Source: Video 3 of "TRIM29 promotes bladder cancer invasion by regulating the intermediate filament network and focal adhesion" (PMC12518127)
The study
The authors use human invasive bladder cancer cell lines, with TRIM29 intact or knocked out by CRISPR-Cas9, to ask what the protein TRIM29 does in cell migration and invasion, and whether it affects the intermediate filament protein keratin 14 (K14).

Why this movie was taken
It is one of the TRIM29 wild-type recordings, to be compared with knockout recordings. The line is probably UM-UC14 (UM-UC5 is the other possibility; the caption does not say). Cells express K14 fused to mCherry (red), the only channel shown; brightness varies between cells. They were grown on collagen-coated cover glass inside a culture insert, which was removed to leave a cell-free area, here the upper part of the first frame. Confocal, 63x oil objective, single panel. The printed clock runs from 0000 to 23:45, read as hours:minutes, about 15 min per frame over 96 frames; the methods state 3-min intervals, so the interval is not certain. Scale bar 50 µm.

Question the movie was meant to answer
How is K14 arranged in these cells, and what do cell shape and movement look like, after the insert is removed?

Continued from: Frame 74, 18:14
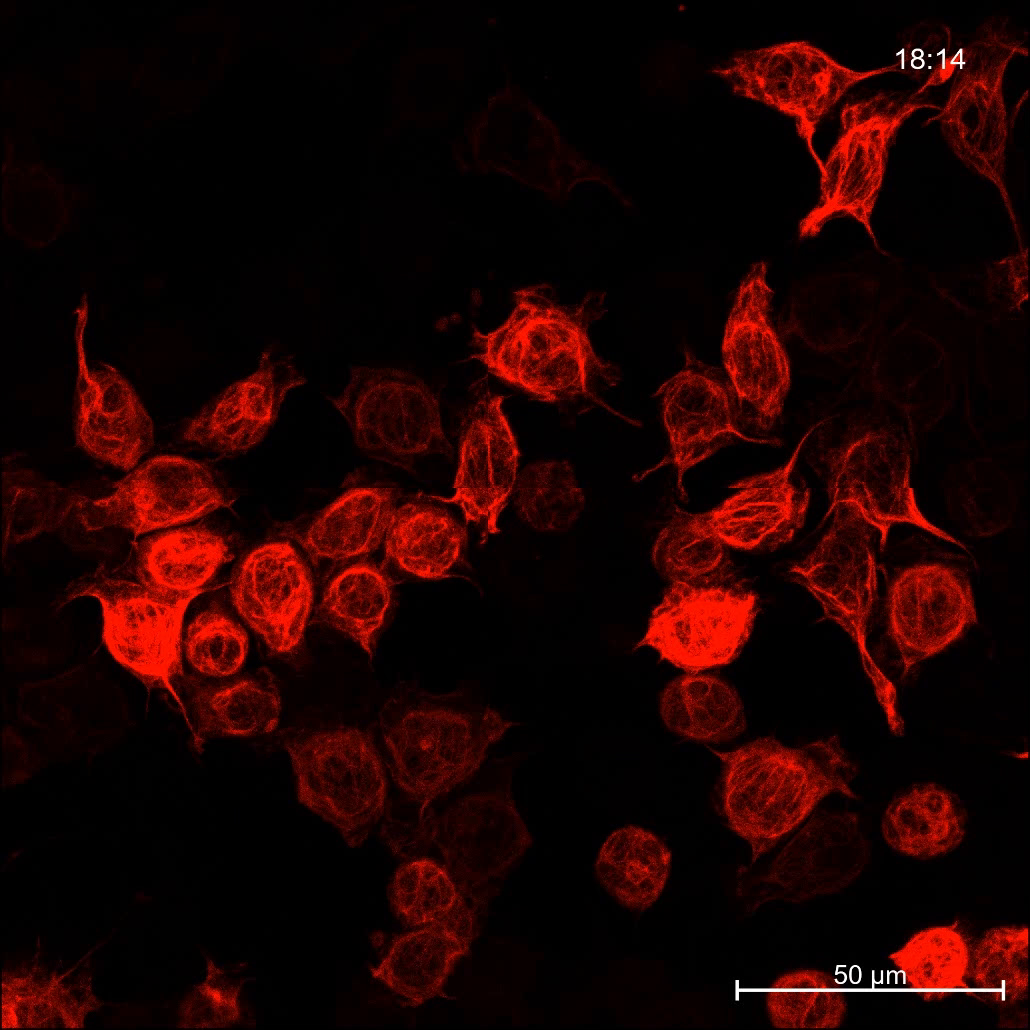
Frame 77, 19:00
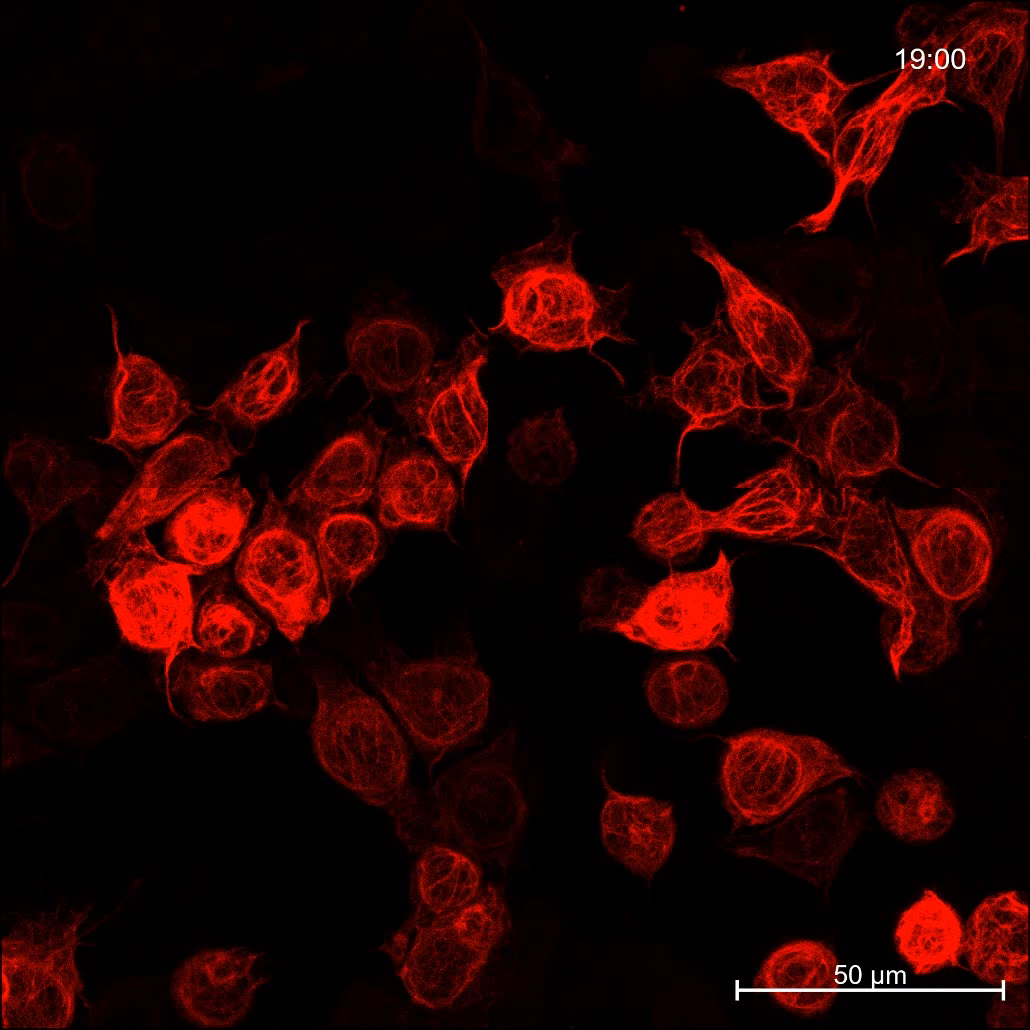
The group keeps inching toward the gap with no clear division, and rear release again accompanies forward movement. On the flank behind the advancing end, the thick K14 rear corner thins from 18:30 and is gone by 19:00. Its cell rounds up and moves about 8 µm, consistent with a loaded adhesion yielding. Beside it, the long-tailed cell pulls its tail tip in by roughly 10 µm, and this time its body follows.

The central cell gains about 8 µm while its rear tail slides after it, and a nearby spindle draws K14 into a long gapward cone.

At the advancing end, the follower stretches into a spindle over a nearly stationary K14 foot, gaining about 8 µm; the leader hardly moves. Cells can therefore advance by elongating before the rear lets go.

The bristly oval re-extends pointed processes, so contraction now fits better than mitotic rounding. A deeper round cell also sprouts thin K14 spikes and shifts about 7 µm gapward, probably re-adhering.

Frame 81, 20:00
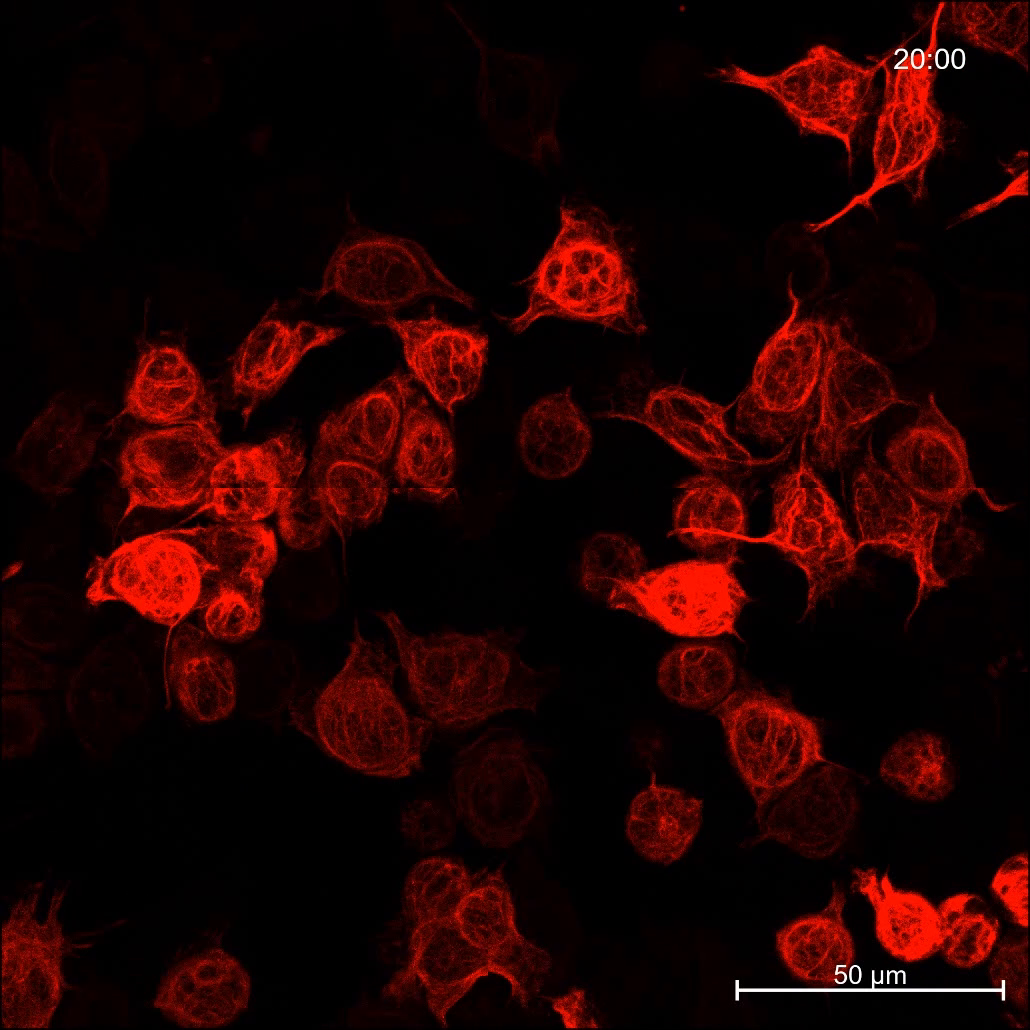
A cell inside the clustered flank probably divides while its neighbours keep crawling. It rounds up with its dark nuclear region indistinct by 19:29, lengthens into an oval by 19:44, and by 20:00 two smaller profiles lie along that axis. Filaments persist throughout, but one profile is dimmer and smaller, so unequal K14 sharing or a focus difference remains possible. The bright cell beside it shifts about 10 µm toward the gap.

A weakly labelled front cell advances about 15 µm and extends side processes, again showing that strong K14 signal is not needed for progress. The central cell gains about 6 µm.

On the other flank, the spindle withdraws most of its gapward K14 cone and its body slips back about 7 µm, so that extension did not hold, probably for lack of stable adhesion. A neighbour's rear tail pulls in about 10 µm.

At the advancing end, the follower's rear foot thins into a tail while staying nearly fixed, consistent with continued stretching before release.

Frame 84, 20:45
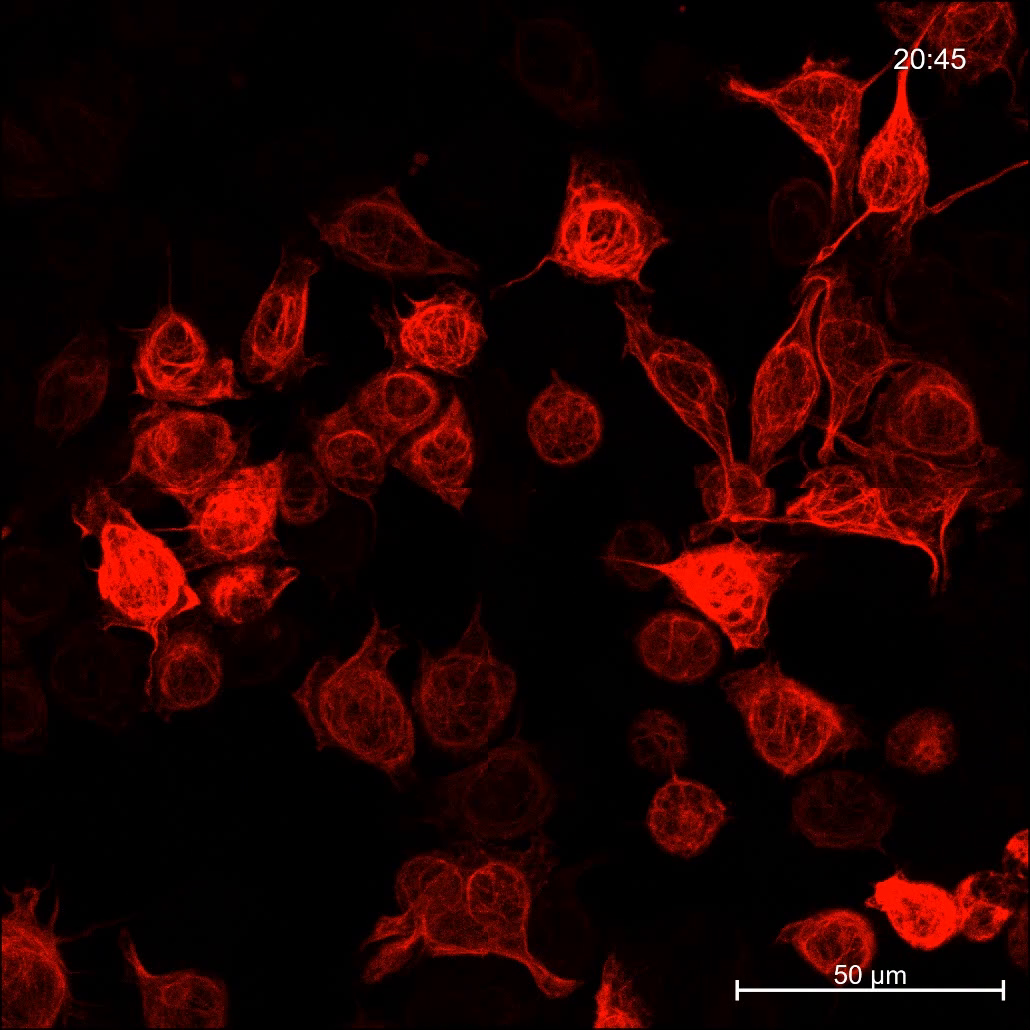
No division is clear here; cells behind the advancing end are turning to point into the gap while their rear processes converge. The sideways spindle swings gapward by 20:29 as its body advances about 9 µm, and its K14-rich rear lengthens toward the round cell behind. Its neighbour narrows into a second spindle, but its body slips back slightly, so elongation again does not guarantee progress. The cell behind them loses its gapward process by 20:29 and flattens parallel to the front, gathering K14 along its rear edge into a thick band ending in a bent tail. Opposed pulling on rear contacts would explain this, though an image seam makes continuity between cells uncertain.

At the advancing end, the follower's foot does not release: its body slips back about 7 µm and compacts, leaving a K14-rich front process stretched. Rear anchorage probably outweighs forward traction for now.

The central cell gains about 7 µm. Its neighbour across the gap withdraws its rear point and rounds up; contraction or early mitosis would fit.

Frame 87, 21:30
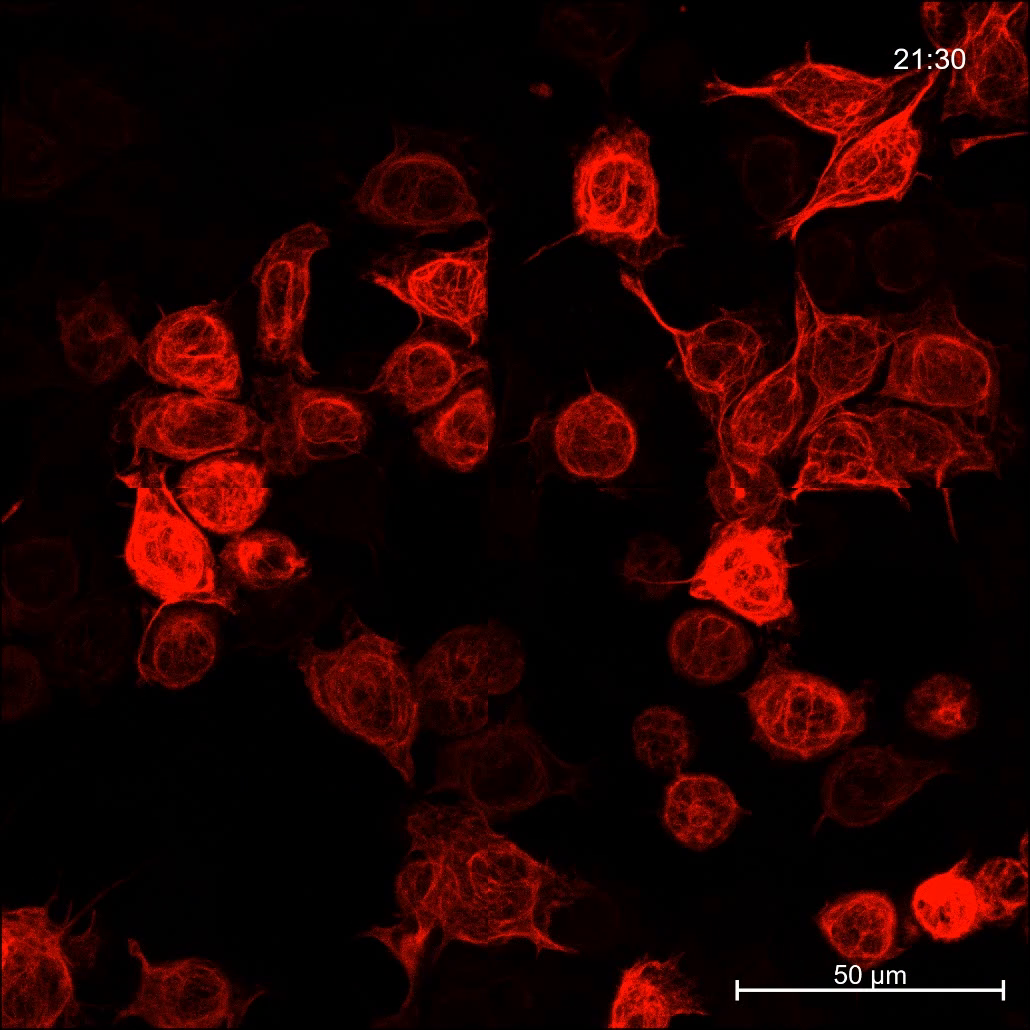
The cells on the flank behind the advancing end are letting go behind and drawing together, though their bodies do not all advance. The thick rear K14 band pulls in about 10 µm toward the gap, and by 21:00 it separates from the bent tail. My 20:45 reading of one band ending in that tail was therefore probably two overlapping cells. The sideways-turned spindle shifts about 9 µm toward its neighbours and rounds up, while the tip of its front process barely moves. The process thins into a K14-rich stalk, as retained front adhesion would produce. The second spindle slips back again.

At the advancing end, the follower's side tether parts by 21:00. Its rear foot slides only about 6 µm, mostly sideways, and the tail does not shorten, so the rear still holds and the body gains little.

The central cell advances about 8 µm as its tail slides; a weakly labelled front cell gains about 10 µm. A spiked deeper cell rounds by 21:15 and looks bilobed by 21:30, possibly dividing, though an image seam makes this tentative.

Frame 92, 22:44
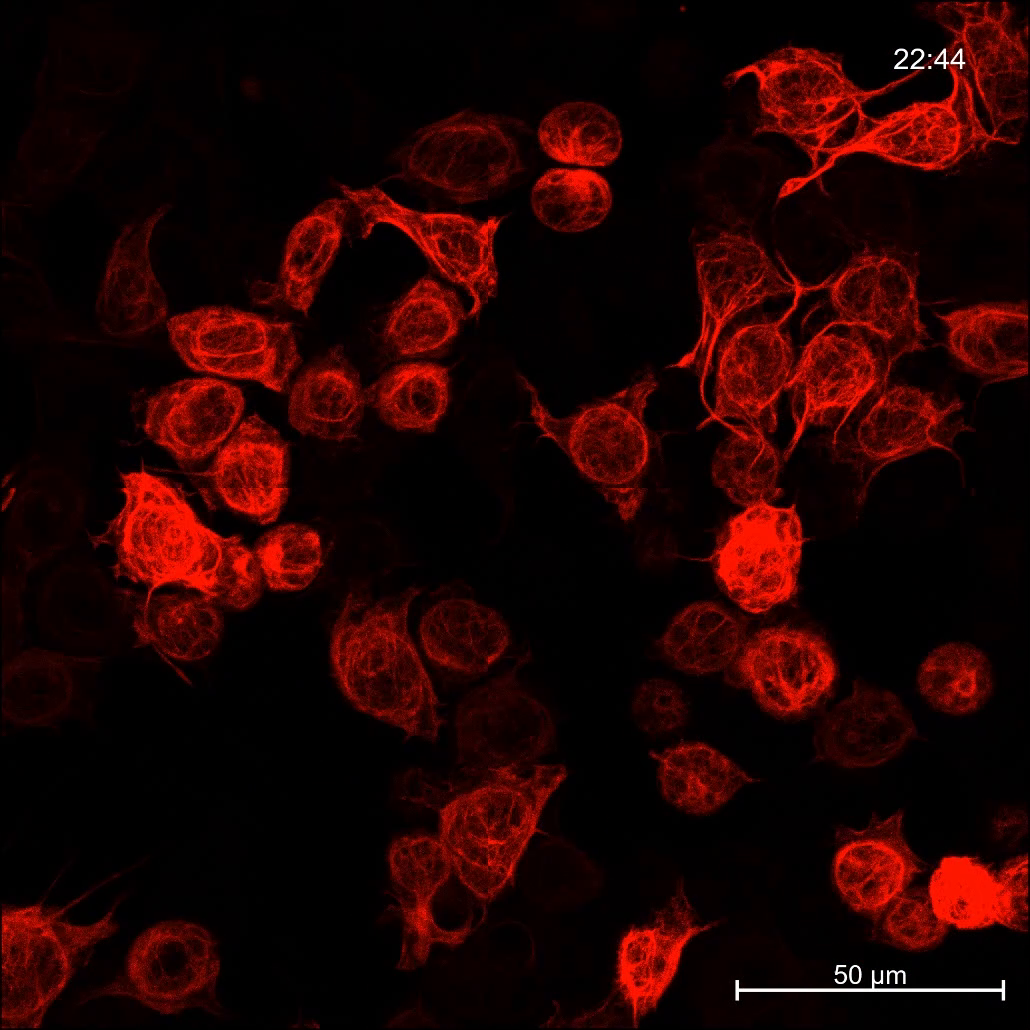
The central cell interrupts its crawl to divide. It narrows and loses its rear tail by 22:00, is spherical at 22:15 and becomes two daughters by 22:44. K14 stays filamentous, with thick bands in the sphere. In both daughters filaments fan from dense K14 at their facing sides, probably gathered there by cytokinetic constriction. The similarly bright pair suggests fairly even sharing. The deeper cell that looked bilobed at 21:30 is two round cells by 21:45, so it too was dividing; one soon slips out of view beneath a neighbour.

On the flank behind the advancing end, the stalked cell's body moves about 15 µm gapward while the stalk's tip pulls back about 20 µm, ending as a rear point. The front adhesion I inferred at 21:30 therefore did not guide it; the cell released it and advanced elsewhere. A neighbour's gapward process bends into an S between crowded cells, so it is probably slack.

A round cell behind the centre re-extends K14-filled processes from 22:00 without dividing. The weakly labelled front cell gains about 10 µm. At the advancing end, the follower shifts sideways, its tail persisting.

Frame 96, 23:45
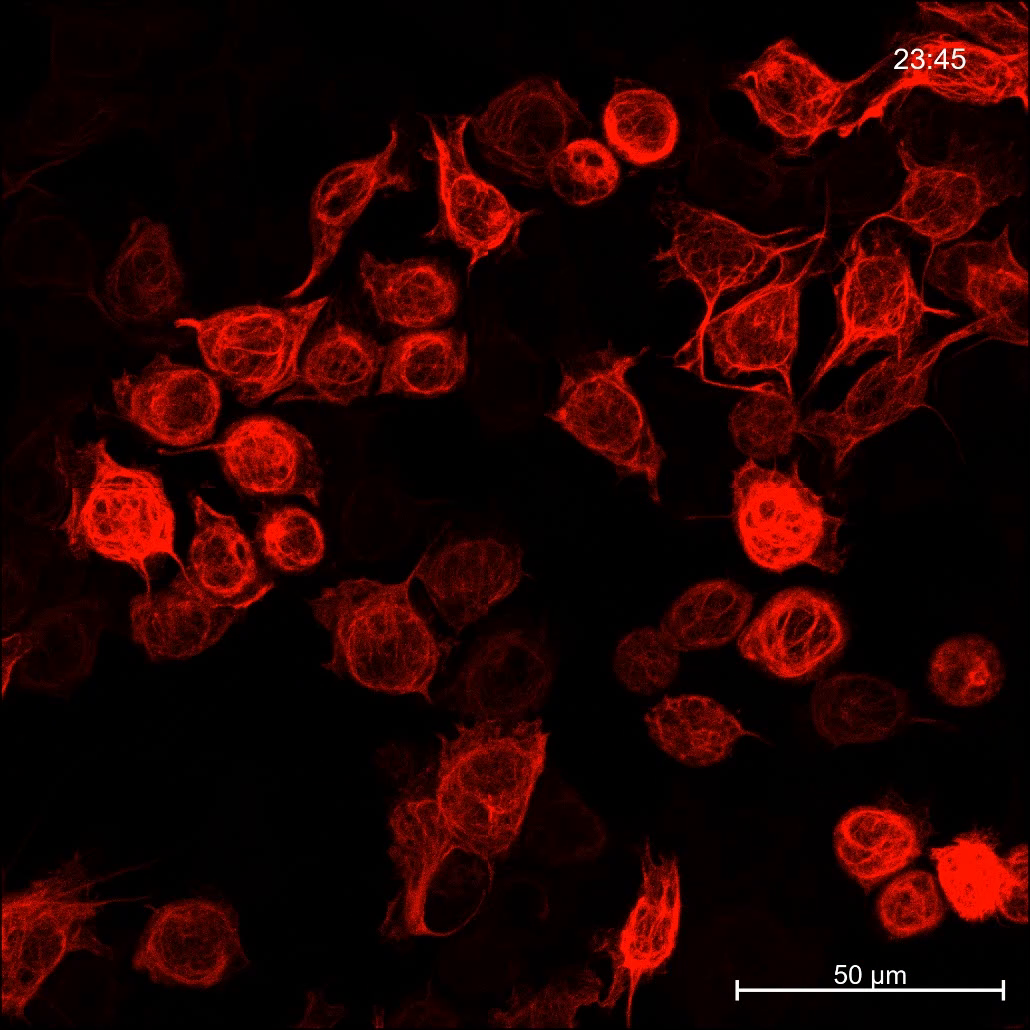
The recording ends with the margin still polarizing toward the gap as shared contacts part and K14 is pulled into new shapes. In the crowded group behind the advancing end, the K14 link between two front cells stretches thin and is gone by 23:45. One of them gains about 20 µm, and a cell behind advances about 15 µm trailing thick K14 bundles. The S-shaped process straightens as its cell tapers, so it was probably slack and is now loaded.

On the other flank, a K14-rich bridge opens between 23:14 and 23:29. One partner becomes a spindle and the other swings its process gapward; their bodies gain roughly 8 to 12 µm. At the advancing end, the follower and its rear foot finally slide together, about 15 µm.

The new central daughters pivot around each other but stay round, as after earlier divisions. K14 spreads from their facing sides around each cell, probably rebuilding cages. K14 is still filamentous after nearly 24 hours, a baseline for the knockout.

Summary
These cells invade open collagen by a loose, collective crawl: individuals polarize, stretch, release their rears and exchange neighbours. Actin presumably drives protrusion, while K14 is reshaped along with the cell. At 0000 the front cells lie along the margin with K14 caged around their nuclei. The centre advanced only about 15 to 20 µm by 10:00, while cells at the ends went ahead. Several front and second-row cells divided between about 03:15 and 08:29; daughters respread after waits of about one hour to more than four. From 10:00 to 23:45 the central front gained roughly 100 µm, with further divisions, including the central leader's at 22:15–22:44. Crawling cells fanned fine K14 forward and trailed thick bundles, tails and links to neighbours. Many advances came as rear attachments shortened or slid, but some cells moved by elongating first, and others slipped back. Filaments persisted through crawling and the visible divisions, though one rounded cell looked hazier (13:15). One cell lacked resolvable filaments, and its fate is unclear.

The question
The movie answers this partly. In these TRIM29-intact cells K14 forms an extended filament network: perinuclear cages with cortical strands (0000, 10:00), thick bundles in tails and cell-cell links (14:45, 19:00), and fine forward splays (10:00, 14:45). Cells range from round to spindle or multi-spiked, and the margin becomes a loose, irregular group that advances well over 100 µm in places (23:45). Weakly labelled cells also lead, so strong reporter signal is not needed for progress. This recording alone, without its knockout comparison, cannot show that TRIM29 causes any of this. It also lacks actin, membrane and adhesion markers, and the frame interval is uncertain.

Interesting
K14 stays filamentous in rounding cells and daughters (06:00–06:30, 22:15–22:44). The network may be partitioned rather than fully dissolved; in some cultured cells keratin forms granules that are present during mitosis (PMC8624175). Confidence is fairly high for persistence, low for subunit exchange. Test with a chromosome marker, photobleaching and endogenous K14 staining.

Daughters wait for very different times, then spread quickly. The first front pair respread in about an hour (03:15–04:45), one 07:45 daughter in about an hour and a half and its sister in over two hours (10:29–11:00), and an 08:29 daughter only at about 13:00. The first pair faced open collagen and later ones were more crowded, so free space or integrin engagement may limit re-adhesion rather than a fixed timer. Confidence is moderate for the variation and low for its cause, since few pairs were followed. Test by imaging paxillin and actin, varying collagen density, and comparing isolated daughters.

The central front moves about 2 µm per hour before 10:00 and about 7 to 8 afterwards. Loosening contacts, recovery after division, or release from the insert edge could explain it. A faint object in the gap stays within about 1 µm between 03:00 and about 17:00, so stage drift does not explain the speed-up. Confidence in the speed-up is fairly high and in its cause low, and different cells lead at different times. Test by tracking nuclei, blocking division, and perturbing desmosomes.

